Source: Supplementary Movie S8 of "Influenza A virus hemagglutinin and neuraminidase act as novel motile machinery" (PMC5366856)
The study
The authors label influenza A virus particles with a fluorescent dye, follow single particles on receptor-coated glass and on cells, and test what the viral surface proteins hemagglutinin (binds sialic acid receptors) and neuraminidase (cleaves sialic acid) do there.

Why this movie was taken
It is the drug-treated member of a pair filmed on a cell surface. Human erythrocytes were attached as a monolayer to poly-L-lysine-coated glass. Aichi/2/68 (H3N2) virus labelled with octadecyl rhodamine B (R18) was added in the presence of zanamivir, a neuraminidase inhibitor. The first frame is a bright-field image of the erythrocytes; later frames are greyscale TIRF fluorescence, in which bright spots are labelled virus. Single panel. Images were usually taken every second; playback is 100x speed; no clock is printed. Scale bar 10 µm (first frame).

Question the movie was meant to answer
How do virus particles behave over time on the erythrocyte surface when neuraminidase is inhibited?

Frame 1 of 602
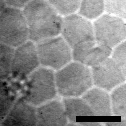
The system is influenza virus on a host membrane it can bind but not infect productively. Erythrocytes carry dense sialic acid, largely on glycophorins, and many weak hemagglutinin–sialic acid bonds together hold a virion. Each bond can break and re-form, while neuraminidase cuts sialic acid from receptors under or beside the particle. Exchange of bonds combined with receptor cleavage could let a virion shift across the surface or detach. Mature erythrocytes lack endocytosis and motor-driven surface transport, so particle movement here should mostly reflect virus–receptor chemistry, plus any drift of receptors in the membrane. Zanamivir occupies the neuraminidase active site but should leave hemagglutinin binding intact, so the experiment asks what binding alone allows. If cleavage drives motion, virions should stay largely in place.

At this point only the substrate is visible. The erythrocytes have spread on poly-L-lysine and packed into a nearly continuous sheet of polygons about 7–8 µm across, separated by narrow gaps at their borders. Two neighbours right of centre appear overlapped or folded, and a knobbly body at the left is probably a crenated erythrocyte (echinocyte), though another cell or debris is possible. The virus cannot be assessed in bright field; the R18 signal in the coming TIRF frames will show it.

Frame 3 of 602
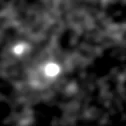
R18-labelled virions are now visible on the erythrocyte layer, apparently held by hemagglutinin–sialic acid bonds. Two strong signals and a few weak ones stand above an uneven background. This is the first fluorescence view, so it gives starting positions but cannot show whether any particle is moving or when it bound.

If the fluorescence and bright-field views are registered at the same scale, both bright particles lie at or near erythrocyte borders, one by a junction at the left and one by the junction near the centre. TIRF excites dye only within roughly 100–200 nm of the glass, so virus may be visible where gaps let it reach the cell underside, while particles on top of thick cells would be missed.

At that scale the bright spots span 2–3 µm, far wider than a single virion's optical image. They could be virus clusters, but smoothing and saturation could also enlarge them, so brightness cannot count virions. The faint spots may be dimmer particles, R18 in membrane, or background.

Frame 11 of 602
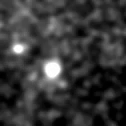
Both virions (or virus clusters) stay bound where they were, with no displacement beyond the frame-to-frame wobble of their outlines. If each frame is one second, this covers only about eight seconds. Even so, single hemagglutinin–sialic acid bonds are weak, with affinities in the millimolar range (PMC7371231), and form and break rapidly (PMC6107293), so some have probably broken and re-formed under each particle. Enough others would hold at any instant to stop it detaching or rolling on. With zanamivir blocking cleavage, the same receptors should remain available for rebinding, which fits a particle that stays in place. The interval is too short to credit the drug, because virus with active neuraminidase could also pause this long.

Single frames make the faint spots look random, but taken together these frames leave two at fixed sites, one well above the larger particle and one about 6 µm to its upper right. They could be dim virions held in the same way, or dye and fluorescence fixed in the membrane. No new particle can be shown to have landed, which leaves two bright particles and two dim candidates to follow.

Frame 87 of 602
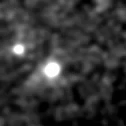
Both virions (or clusters) remain anchored to the erythrocyte surface for roughly another 76 seconds, assuming one frame per second. Neither one detaches, and their centres shift by only about 0.1 µm or less. If single hemagglutinin–sialic acid bonds break and re-form within seconds, each particle has probably exchanged its contacts many times over without losing its site. The likely reason is that, with zanamivir blocking cleavage, the receptors beneath each particle stay intact, so broken bonds re-form locally and no receptor-depleted patch biases movement outward. Strong multivalent binding or trapping at a cell border could give the same result, so the untreated partner movie is still needed.

The two dim candidates, above and to the upper right of the larger particle, stay at their sites over the whole interval, so weakly fluorescent virions may be bound there too, although fixed membrane signal remains possible. The faint signal at the lower left of the larger particle is different: it is a broad patch along a neighbouring erythrocyte, which fits dye or fluorescence in that cell better than a virion.

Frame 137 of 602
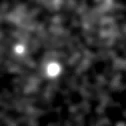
Zanamivir-treated virus keeps its grip on the erythrocyte surface: over about 50 more seconds at one frame per second, neither virion (or cluster) detaches. Their centres move back and forth by 0.1–0.2 µm and end with a slight shift in the same direction, which suggests image wobble rather than independent crawling. Continued local re-formation of hemagglutinin–sialic acid bonds on uncleaved receptors remains a sufficient explanation.

The R18 signal fluctuates from frame to frame without a clear step. The larger particle's saturated core dips once and recovers. The smaller one's averages about a third less after about frame 112, but returns to full size in some later frames, so a fall in R18 signal is only tentative. Bleaching would give a slow fade, and slight lifting within the steep TIRF field could give brief dips; neither is established here, and dimming should not be read as weaker binding.

The dim spots above and to the upper right of the larger particle persist at their sites. The patch at its lower left changes shape from frame to frame but stays over the same erythrocyte, more like membrane dye or cell fluorescence than a separate virion.

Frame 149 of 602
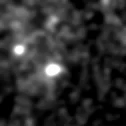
Both virions (or clusters) stay attached to the erythrocyte surface for another 12 seconds or so at one frame per second, with no net displacement beyond the earlier wobble. This adds a little time to the picture of local rebinding to intact receptors but does not test it further.

The larger particle's outline alternates between round and oval, with its long axis changing direction. A loosely held cluster could rock this way while its outer hemagglutinin contacts exchange, but such brief changes are no larger than noise in its R18 signal would produce.

The smaller particle's saturated core is wide again at the end. Bleaching is irreversible, so at least part of its apparent dimming was fluctuation. No spreading R18 cloud forms around either particle, so there is no sign of dye release by membrane fusion.

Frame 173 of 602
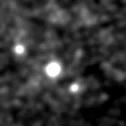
A third R18-labelled particle has probably just reached the erythrocyte surface, below and to the right of the larger virion or cluster. It becomes bright within the last four frames with no track leading to it, as expected if free virus diffuses in from solution and hemagglutinin catches sialic acid. A faint signal at nearly the same place just beforehand could be its approach through the TIRF field, but could equally be noise. Seen clearly only once, it may be bound or merely passing. Zanamivir should not block such capture, since hemagglutinin does the binding.

The two established particles hold their sites for another 24 seconds or so at one frame per second, and the larger one's saturated core is as wide as before, so no lasting dimming is evident yet.

The dim signal above the larger particle stays at its site and is on average about twice as strong as before. A virion already bound there could have come closer to the glass or gained a companion. Its dip in the last frame is no larger than its usual frame-to-frame variation, so it gives no reason to think it has left.

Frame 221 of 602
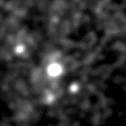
The third virion (or cluster) did bind: it has held its landing site for about 48 seconds at one frame per second, moving no more than the established pair, so it was not merely passing. Hemagglutinin probably engaged many sialic acids soon after contact, and with zanamivir blocking cleavage it has kept enough of them to stay put. This is slightly stronger evidence than the first two particles gave, since they were already bound when fluorescence imaging began and could have been selected for unusually firm attachment.

A fourth, dimmer particle has probably been captured below the larger one; its signal appears about halfway through the interval and then stays at one spot for roughly 26 seconds without a visible approach track.

The third and smaller original particles dim and recover in place, so their intensity changes do not signal release. The dim candidate above the larger particle remains at its site, on average well above background, so it too has not left.

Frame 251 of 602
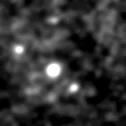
Immobility now extends to what are probably smaller particles with fewer hemagglutinin contacts. Over about 30 more seconds at one frame per second, the two original virions (or clusters) and the later arrival keep their sites, and the arrival has now stayed bound for roughly 80 seconds. The dim particle above the larger one brightens near its old position during the second half of the interval, behaving like a bound virion rather than a mark in the membrane. If dimness means one or a few virions, staying put does not require a large cluster, although dimness could also reflect sparse dye or greater distance from the glass.

The fourth particle nearly merges with background in single frames, but its average signal has fallen only slightly since it arrived and its site is unchanged. It therefore probably remains captured, and the flicker is mostly noise in a weak signal. No particle crawls, as expected if uncleaved receptors let broken bonds re-form locally.

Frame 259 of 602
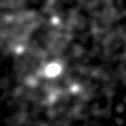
A mobile virus particle or cluster crosses the surface without being caught, in contrast to the anchored ones. It appears suddenly to the lower right of the later arrival, nearly as bright as that particle, lies about 2.4 µm farther on two seconds later (at one frame per second), and is gone after that, apparently out of the field. This is far brighter than background fluctuations. Free virus drifting through the TIRF field, or brief hemagglutinin contacts that never became multivalent, could both move this fast. Two separate particles could also give the two sightings.

The three brighter virions or clusters stay put. The virion above the larger particle keeps its site, dips in one sampled frame and is bright again within about two seconds, which is better explained by noise in its R18 signal than by release and recapture at exactly that spot. The fourth particle is detectable throughout at one site, which strengthens the case that it was captured. The patch at the lower left of the larger particle looks compact and round at the end, but it lies within the long-standing diffuse signal over that erythrocyte, so one such view does not show a virion.

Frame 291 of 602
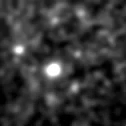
Hemagglutinin alone continues to hold virus in place: over about 32 more seconds at one frame per second, the two original virions (or clusters) and the later arrival keep their sites. That arrival has now stayed bound for about two minutes without crawling, probably long enough for many bond exchanges on receptors that zanamivir keeps uncleaved. This fits other work in which influenza bound to receptor-coated sensors was virtually irreversibly attached once neuraminidase was blocked (PMC6107293). The virion above the larger particle is detectable throughout near its site and is now clearly brighter than it was at the start.

The fourth particle blurs in single frames but keeps most of its average signal at one site, so its continued capture is likely. The signal at the lower left of the larger particle spreads again into the diffuse patch it came from. Of two faint spots above and right of the larger particle, the nearer is the dim candidate present since the first fluorescence frames. The farther one is new and seen only in the last frame, so it could be a virion just arriving, but its binding cannot yet be judged.

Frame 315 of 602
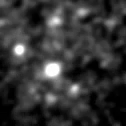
Virus is building up on the erythrocytes, with captures but no clear releases. The signal far above and to the right of the larger virion (or cluster) has stayed at one site for about 24 seconds at one frame per second, bright from its first appearance, so it is probably a fifth bound particle held by hemagglutinin. The dim spot nearer the larger particle's right side flickers in single frames but has kept the same site and average strength since fluorescence imaging began, so it is not a new contact. It is either a faint virion bound all along or a fluorescent point in the membrane.

The two original particles and the later arrival stay put, the arrival now for nearly two and a half minutes. Arrivals that stay fit receptors kept intact by zanamivir, although only a few particles have been followed.

The upper virion brightens, fades and brightens again in place, while the later arrival dips and recovers at a different moment. A shared focus shift therefore cannot explain the flicker, and because each particle's dips rarely last from one sampled frame to the next, noise is the simplest cause. The fourth particle also recurs at its site and probably remains captured.

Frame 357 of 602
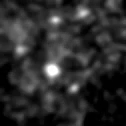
The virus–erythrocyte bonds still hold: over about 42 seconds at one frame per second, the larger virion (or cluster) and the later arrival keep their sites, the arrival now for about three minutes. The fifth particle is present at its site throughout and ends bright, so its capture is now well supported.

The smaller original particle changes most. It dims over the last few seconds and ends far weaker, with a slight apparent offset that its poor signal could produce. Partial lifting as some hemagglutinin contacts break could lower its R18 signal, but noise or fluctuation is as likely, and it has not clearly detached. A diffuse haze beside it resembles background elsewhere and is not evidence of dye release by fusion.

The fourth particle fades and returns repeatedly, strong again only four seconds before the end, where it is faint. Its average signal is as high as in the previous interval, so it probably remains bound. Farther below and to the left, a bright spot shows in one sampled frame and is gone in the next, perhaps a virion that touched the surface without holding.

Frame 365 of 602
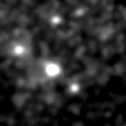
The smaller original virion (or cluster) was still bound through its dim spell. Within about three seconds, at one frame per second, its R18 signal is back, and apart from one brief dip it stays centred on its usual site, so the earlier offset came with poor signal rather than crawling. Such quick recovery argues against bleaching, dye loss or lasting detachment. Brief rocking in the TIRF field while other hemagglutinin contacts held could explain the dip, as could noise.

The fourth particle reappears compactly at its old site, then fades again, consistent with a bound but weakly fluorescent particle. The virion above the larger particle blurs and then sharpens in place, while the larger particle and later arrival do not move.

The fifth particle dips and recovers. Its apparent centre wanders by about half a micrometre, but that is its usual frame-to-frame scatter, so no movement is shown. Overall, binding without neuraminidase activity still shows no sustained travel.

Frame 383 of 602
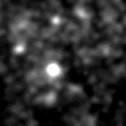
Virus held by hemagglutinin still does not travel, though the later arrival dims, recovers midway and then weakens to a smear at its usual site. Over these 18 or so seconds, at one frame per second, partial lifting could cause this, as could noise; one poor view does not show release. The fourth particle is bright over the same final seconds, so a uniform focus or illumination change cannot explain both. Its return to the same site supports continued binding.

The two original particles and the upper virion stay put, and the fifth particle also stays at its site.

To the right of the larger particle, two dim spots about 2.4 µm apart are both present through the interval. They can look like one signal that jumps because each flickers separately, but they keep fixed sites, so they are not a virion hopping between receptors. A further faint signal toward the right edge in the last frame is too brief to interpret.

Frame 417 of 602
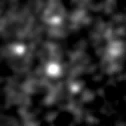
Two more particles have probably been captured. At the far right a signal appears about two seconds into the interval (one frame per second) and stays near one site for the remaining half minute, well above background on average though it is lost in single frames and ends broad. A weaker one appears below and to the right of the later arrival at about the same time and fades without quite disappearing. Neither has a visible approach track, as expected for free virus caught by hemagglutinin from solution. The faint signal near the right edge in the previous frame lay about 2 µm away and may have been an approach, but no path links them.

Hemagglutinin has not let go of the later arrival. Within about eight seconds its R18 signal is compact again, and despite another dip it ends strong at the same site, bound for roughly four minutes. The smear was probably noise or brief rocking within the TIRF field.

The two original particles keep their sites. The upper virion has shifted perhaps 0.3 µm sideways since its brightening, too little and too slow to call travel. The fourth and fifth recur in place and end faint, which is usual for their flicker. No particle shows sustained travel while zanamivir blocks cleavage.

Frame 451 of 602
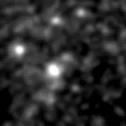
The fifth virion (or cluster) looks firmly held by hemagglutinin: across these 34 or so seconds, at one frame per second, its R18 signal is on average stronger than before and keeps to one site. The fourth particle also recurs in place, though it again ends as a smear.

The two original particles do not move, and the upper virion stays close to its site. The later arrival stays compact and centred for most of the interval, then ends dim after more than four and a half minutes. Since it has recovered from similar dips, this is not evidence of release.

The particle at the far right has settled. It is hard to see in some single frames, but its average signal is as strong as when it arrived and remains near the same place, so it is probably bound virus close to the detection limit. The weaker particle captured at about the same time is fading but still detectable. A faint spot close to the upper right of the larger particle in the last frame has not persisted long enough to show binding.

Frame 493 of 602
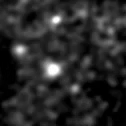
The fifth particle loses about two thirds of its R18 signal within some ten seconds, around frame 480, after nearly three minutes of steady attachment. Bleaching would be gradual and shared with neighbours, so a cluster may have shed some virions while others stayed, or the particle may have lifted within the TIRF field as hemagglutinin contacts broke. A faint signal remains near its site, so complete release is not shown.

Elsewhere hemagglutinin keeps its hold without carrying virus along. Over these 42 seconds or so at one frame per second, both original virions (or clusters) and the later arrival stay at their sites. The later arrival recovers from its dim spell within seconds and has now been bound for more than five minutes, its contacts presumably rebinding many times to local receptors that zanamivir leaves uncleaved. The upper virion has shifted slightly farther in the same direction as before, by a few tenths of a micrometre in total.

The fourth particle persists in place despite fading into background in single frames. The far-right particle also persists, more diffusely. A new dim signal has become established below the smaller original particle, probably another weakly fluorescent capture. The faint spot close to the upper right of the larger particle disappears at once, so it was a brief contact or noise.

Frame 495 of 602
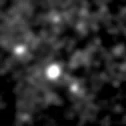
Hemagglutinin keeps the established virions (or clusters) bound, and two more seconds at one frame per second are too few to test how zanamivir affects their mobility. The smaller original particle and the later arrival hold their sites. The upper virion loses much of its R18 signal but stays centred, as in earlier dips from which it recovered, so this does not show release. The larger particle's apparent centre moves by perhaps 0.3 µm while its outline becomes rounder. Its neighbours do not share the shift, so rocking on exchanging contacts is possible, but the change of shape alone could produce it.

The weak remnant of the fifth particle is still near the old site, and another faint signal appears about 3 µm away, toward the larger particle. A virion shed from the fifth particle or a separate brief contact could explain the second signal, but the surrounding background rearranges just as much, so neither can be called an event. The fourth particle is only a smear in these frames, which is within its usual flicker.

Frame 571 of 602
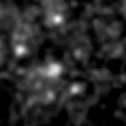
Hemagglutinin still holds the established virions (or clusters) without carrying them far: over about 76 seconds at one frame per second, both original particles and the later arrival keep their sites, the later arrival now for about six and a half minutes.

The upper virion is the exception. Its signal recovers within seconds to the level it has held for about five minutes, but its centre has crept roughly 0.4 µm in one direction over that time, while the bright particles shifted less than 0.1 µm. It remains a single compact spot. Slow bond exchange or drift of receptors in that cell's membrane could carry it without neuraminidase; local deformation of the cell is also possible.

The larger particle is now fading as a trend beneath its flicker. The background and the patch at its lower left fade too, so bleaching is the likeliest cause, and the patch is not evidence of dye released by fusion, which should have brightened it.

The fourth particle remains detectable at its site. The fifth stays at about a third of its former signal, centred about 0.4 µm from its old position, so part of it is still attached. The far-right and lower-left dim particles persist. The spot above and right of the larger particle is the dim signal present since the first frames.

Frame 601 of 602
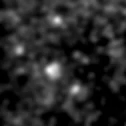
Virus bound by hemagglutinin ends the movie essentially where it began. At one frame per second, both original virions (or clusters) have kept their sites to within about 0.3 µm for ten minutes, and the later arrival to within about 0.2 µm for seven. The original at the left and the later arrival dip and recover at different times during these last 30 seconds, without release. This immobility fits local rebinding to receptors that zanamivir leaves uncleaved, but assigning it to neuraminidase needs the untreated partner movie.

The larger particle flickers around a level well below its starting one, and the patch beside it stays dim, so there is still no sign of fusion. The upper virion ends slightly dim, within its usual flicker, still as bright as any time in recent minutes and a little farther along its slow drift.

The fourth particle is weak but still at its site. A faint remnant of the fifth also persists, as do the far-right particle and the one below the smaller original. The two spots above and right of the larger particle, about 2.4 µm apart, are the fixed dim pair followed earlier rather than new or hopping contacts.

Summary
Influenza hemagglutinin holds a virion to an erythrocyte through many weak bonds to sialic acid. Single bonds form and break rapidly, while the others keep the particle attached (PMC6107293). Zanamivir should stop neuraminidase from removing these receptors, so broken bonds can re-form locally.

Times assume one frame per second. Two bright R18-labelled virions or clusters were already bound in the first fluorescence frames and stayed within about 0.3 µm of their sites for ten minutes. A dim upper particle was also present from the start, brightened to several times its first level, and crept slowly. Others landed and stayed: a bright one at about 170 s, which moved less than 0.2 µm in seven minutes, a fourth at about 195 s, a fifth at about 290 s, and fainter ones at about 385 s and 440–460 s. The fifth lost about two thirds of its signal near 480 s but did not vanish. One bright particle crossed the field in a few seconds at about 255 s without being caught. Brief dimming was mostly frame-to-frame noise. I saw no convincing fusion.

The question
With neuraminidase inhibited, virus stays bound to the erythrocyte surface and is nearly immobile, and new virus can still be captured. Frames 3 to 601 show this for the two original particles, and frames 173 to 601 for the later arrival. Frames 291, 417 and 601 show the same main sites occupied minutes apart.

The untreated partner (Movie S7) supports a role for neuraminidase. There the first bright particle wandered up to 0.9 µm within the first ten minutes and 2.6 µm within fifteen, another ended over 1 µm from its first site, and dim particles came and went. However, one untreated particle stayed within about 0.4 µm and others paused for minutes. On receptor-coated glass, other work reports that an inhibitor completely halted influenza A movement (PMC5752937). The comparison here rests on a few particles, and the treatment label rests on file order.

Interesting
First, the upper particle moved steadily about 0.4 µm in one direction over the last five to six minutes, about 0.36 µm more than its bright neighbours, while remaining a single spot. Virions might creep by bond exchange or with diffusing receptors even without cleavage; local cell deformation is the main alternative. Confidence that it moved is moderate, in the cause low. A membrane marker and zanamivir doses would test it.

Second, the fifth particle's abrupt loss of signal near 480 s left a remnant centred about 0.4 µm away. A cluster shedding some virions would explain both changes, as could tilting or lifting. Confidence is low to moderate. Single virions of known brightness would separate these.

Third, the larger and smaller original particles, the general background and a patch of cell signal all fade over ten minutes, while the upper particle does not. Bleaching is the likeliest cause of the shared fade, with moderate confidence; the upper particle may have come closer to the glass or gained a companion. Varied light exposure and a covalent, non-transferring label would test this. Particles near cell borders are not good evidence of trapping there, because about half of random positions lie as close to a border.

